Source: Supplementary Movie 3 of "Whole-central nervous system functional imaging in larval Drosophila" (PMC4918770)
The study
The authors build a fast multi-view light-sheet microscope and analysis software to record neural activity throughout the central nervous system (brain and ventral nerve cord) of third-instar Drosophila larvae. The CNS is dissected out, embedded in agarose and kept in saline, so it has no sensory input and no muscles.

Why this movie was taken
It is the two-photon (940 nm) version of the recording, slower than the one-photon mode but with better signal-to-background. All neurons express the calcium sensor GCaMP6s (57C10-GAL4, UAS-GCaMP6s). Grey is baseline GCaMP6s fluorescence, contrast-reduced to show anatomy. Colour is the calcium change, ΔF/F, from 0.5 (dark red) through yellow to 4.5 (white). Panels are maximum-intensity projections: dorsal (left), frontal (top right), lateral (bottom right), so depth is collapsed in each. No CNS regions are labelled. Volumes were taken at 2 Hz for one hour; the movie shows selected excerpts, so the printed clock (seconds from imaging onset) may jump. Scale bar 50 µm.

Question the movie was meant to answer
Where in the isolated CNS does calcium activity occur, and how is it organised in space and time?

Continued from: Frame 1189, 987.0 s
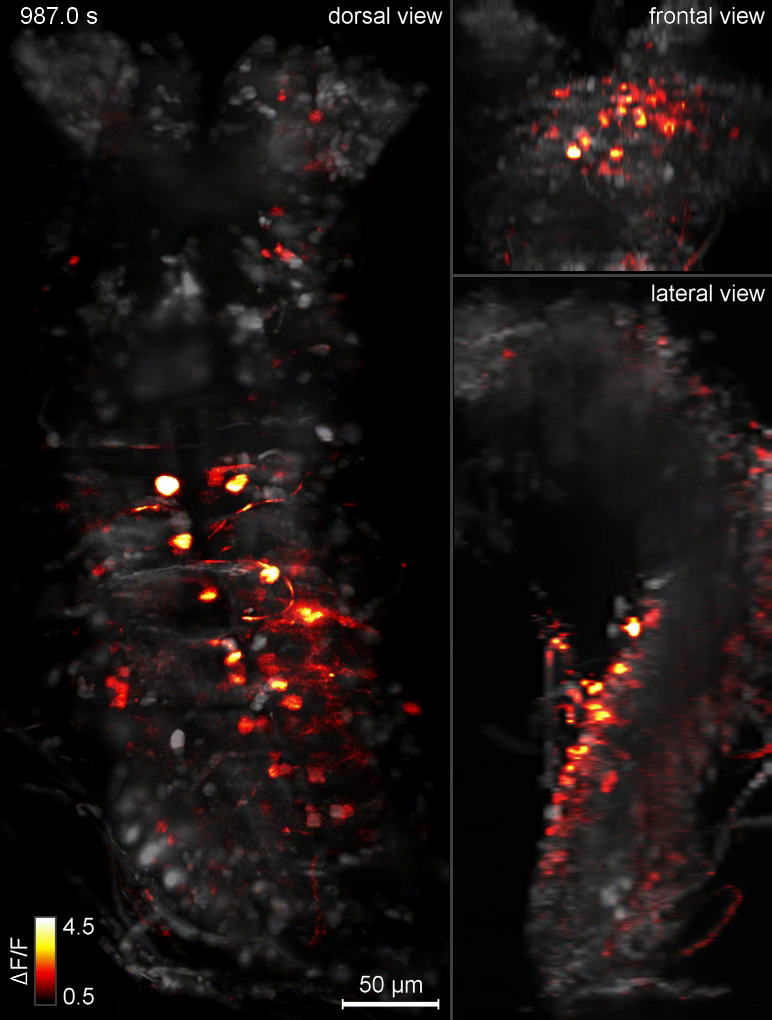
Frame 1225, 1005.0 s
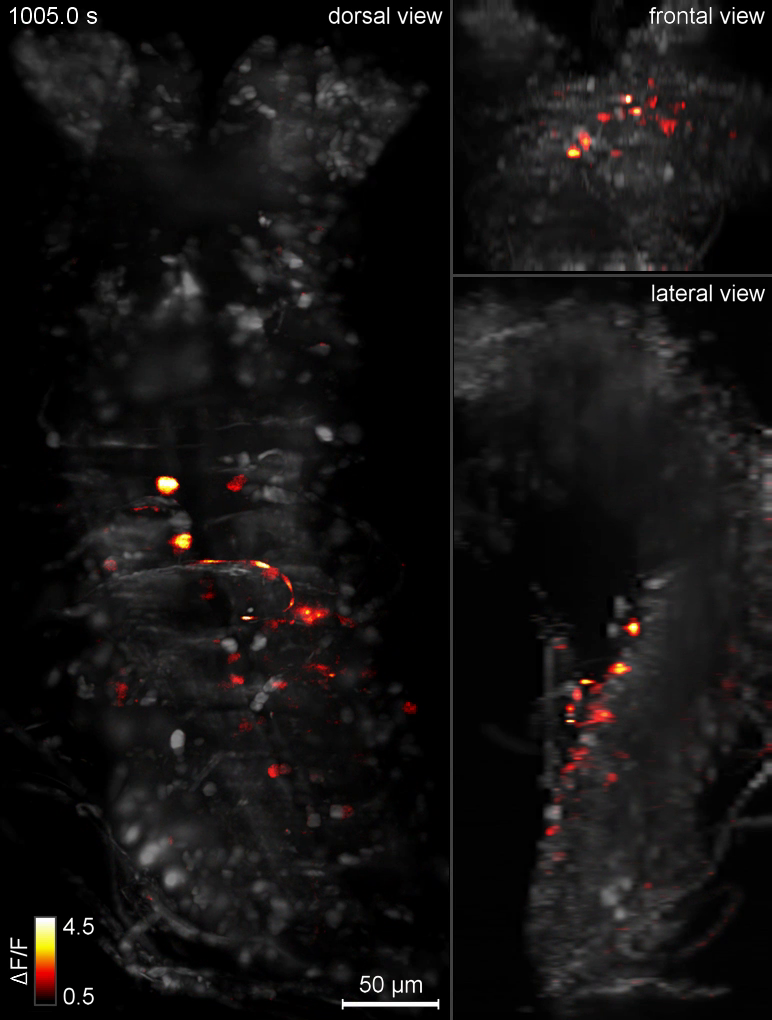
The cord returns to rest, but one midline-crossing neuron, or a small bundle, apparently keeps firing. Diffuse neuropil is near baseline by about 990 s, and most dorsal somata then dim in place, as slow clearance predicts. The arcing fibre that preceded this bout does the opposite: after dimming with the bout, it brightens modestly from 990 s and remains strong at 1005 s, along with the short neurite near the midline. Thin processes should clear calcium quickly, so this is probably ongoing firing.

The soma beside the fibre fades meanwhile, which weakens my suggestion that it is the source, although insect somata often report axonal spiking poorly. The fibre curves into the lingering mid-cord patch, so that patch may include its arbor; but the patch fades while the fibre brightens, so locally excitable circuits there may contribute too.

One anterior dorsal soma stays high while its counterpart across the midline falls sharply. It sits at the ceiling of the ΔF/F scale, so it may simply have started much higher and be falling unseen; a difference in firing cannot be read from this. Brain lobe cells fall to baseline by about 999 s, so the lobe is not visibly sustaining the fibre.

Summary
In the isolated larval CNS, circuits in the ventral nerve cord alternate between near-silence and bouts of coordinated activity, without muscles or sensory feedback. GCaMP6s reports ten bouts in these excerpts. Each begins with anterior neuropil; in most, middle segments and then the tip follow, the opening wave taking about 5–15 s (11–21.5, 197.5–208, 260–272 s). Bouts often hold several waves: about four in the first (tip peaks near 21.5, 27.5, 35 and 43 s), two in the second, third and tenth. Handover to the posterior cord was often abrupt (690–691.5, 880.5–883.5, 967.5–970.5 s). In some bouts the tip fired while segments just ahead stayed weak (431, 438.5, 804, 873 s), and in the eighth a wave then ran back to front (805.5–813 s), so a simple front-to-back wave is an incomplete description. Nerve processes lit up during bouts, probably as motor output. Dorsal somata, probably motor neurons, outlasted the neuropil (826.5 s), mostly consistent with slow calcium clearance. One brain lobe usually joined, and both did in the fifth and tenth bouts, but without fixed timing.

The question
The movie answers this partly. Where: activity is strongest in dorsal cord neuropil and dorsal somata, with nerves, midline fibres and usually one brain lobe taking part (271, 693 s). Organisation: activity comes in bouts of one to four waves, mostly front to back and usually stronger on one side (not in the fifth or seventh), separated by rests of about 30–60 s where recording was continuous. The pattern resembles fictive backward locomotion in other isolated cords, where backward waves also repeat about every 6 s (PMC4637366); I saw one clear back-to-front wave, but the excerpts are selected. Quiet frames (826.5, 1005 s) isolate persistent somata and fibres. Still unclear are cell identities, ventral and deep brain activity (light loss may hide it), order within 0.5 s, and whether brain or cord drives bouts: lobe neuropil led the eighth and tenth but lagged in the fourth and ninth.

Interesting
Midline-crossing fibres brightened before several bouts (196, 257.5, 861, 945–951 s), and one stayed bright at 1005 s as the neuropil quieted. They could help start bouts or simply respond to weak input. I am confident of the timing, but not of causation. Test: identify them with sparse driver lines, then silence or optogenetically activate them.

The brain lobe usually active lies on the cord's usually dominant side. This could reflect shared lateral drive, dissection damage or uneven imaging. In other isolated cords, removing the brain greatly reduces left-right asymmetry (PMC4637366), which favours descending input. I am fairly sure of the bias, unsure of its cause. Test: compare many preparations, rotate the sample, and cut the connectives between brain and cord.

Anterior re-excitation often stalled after a wave (290.5, 369.5, 694.5, 886.5 s), suggesting posterior inhibition or refractoriness. I am confident it recurs, moderately sure of the explanation, since in other bouts a second wave followed within 6–9 s. Test: stimulate anterior segments at set delays after a wave while recording posterior motor neurons electrically, with and without blocked inhibition.

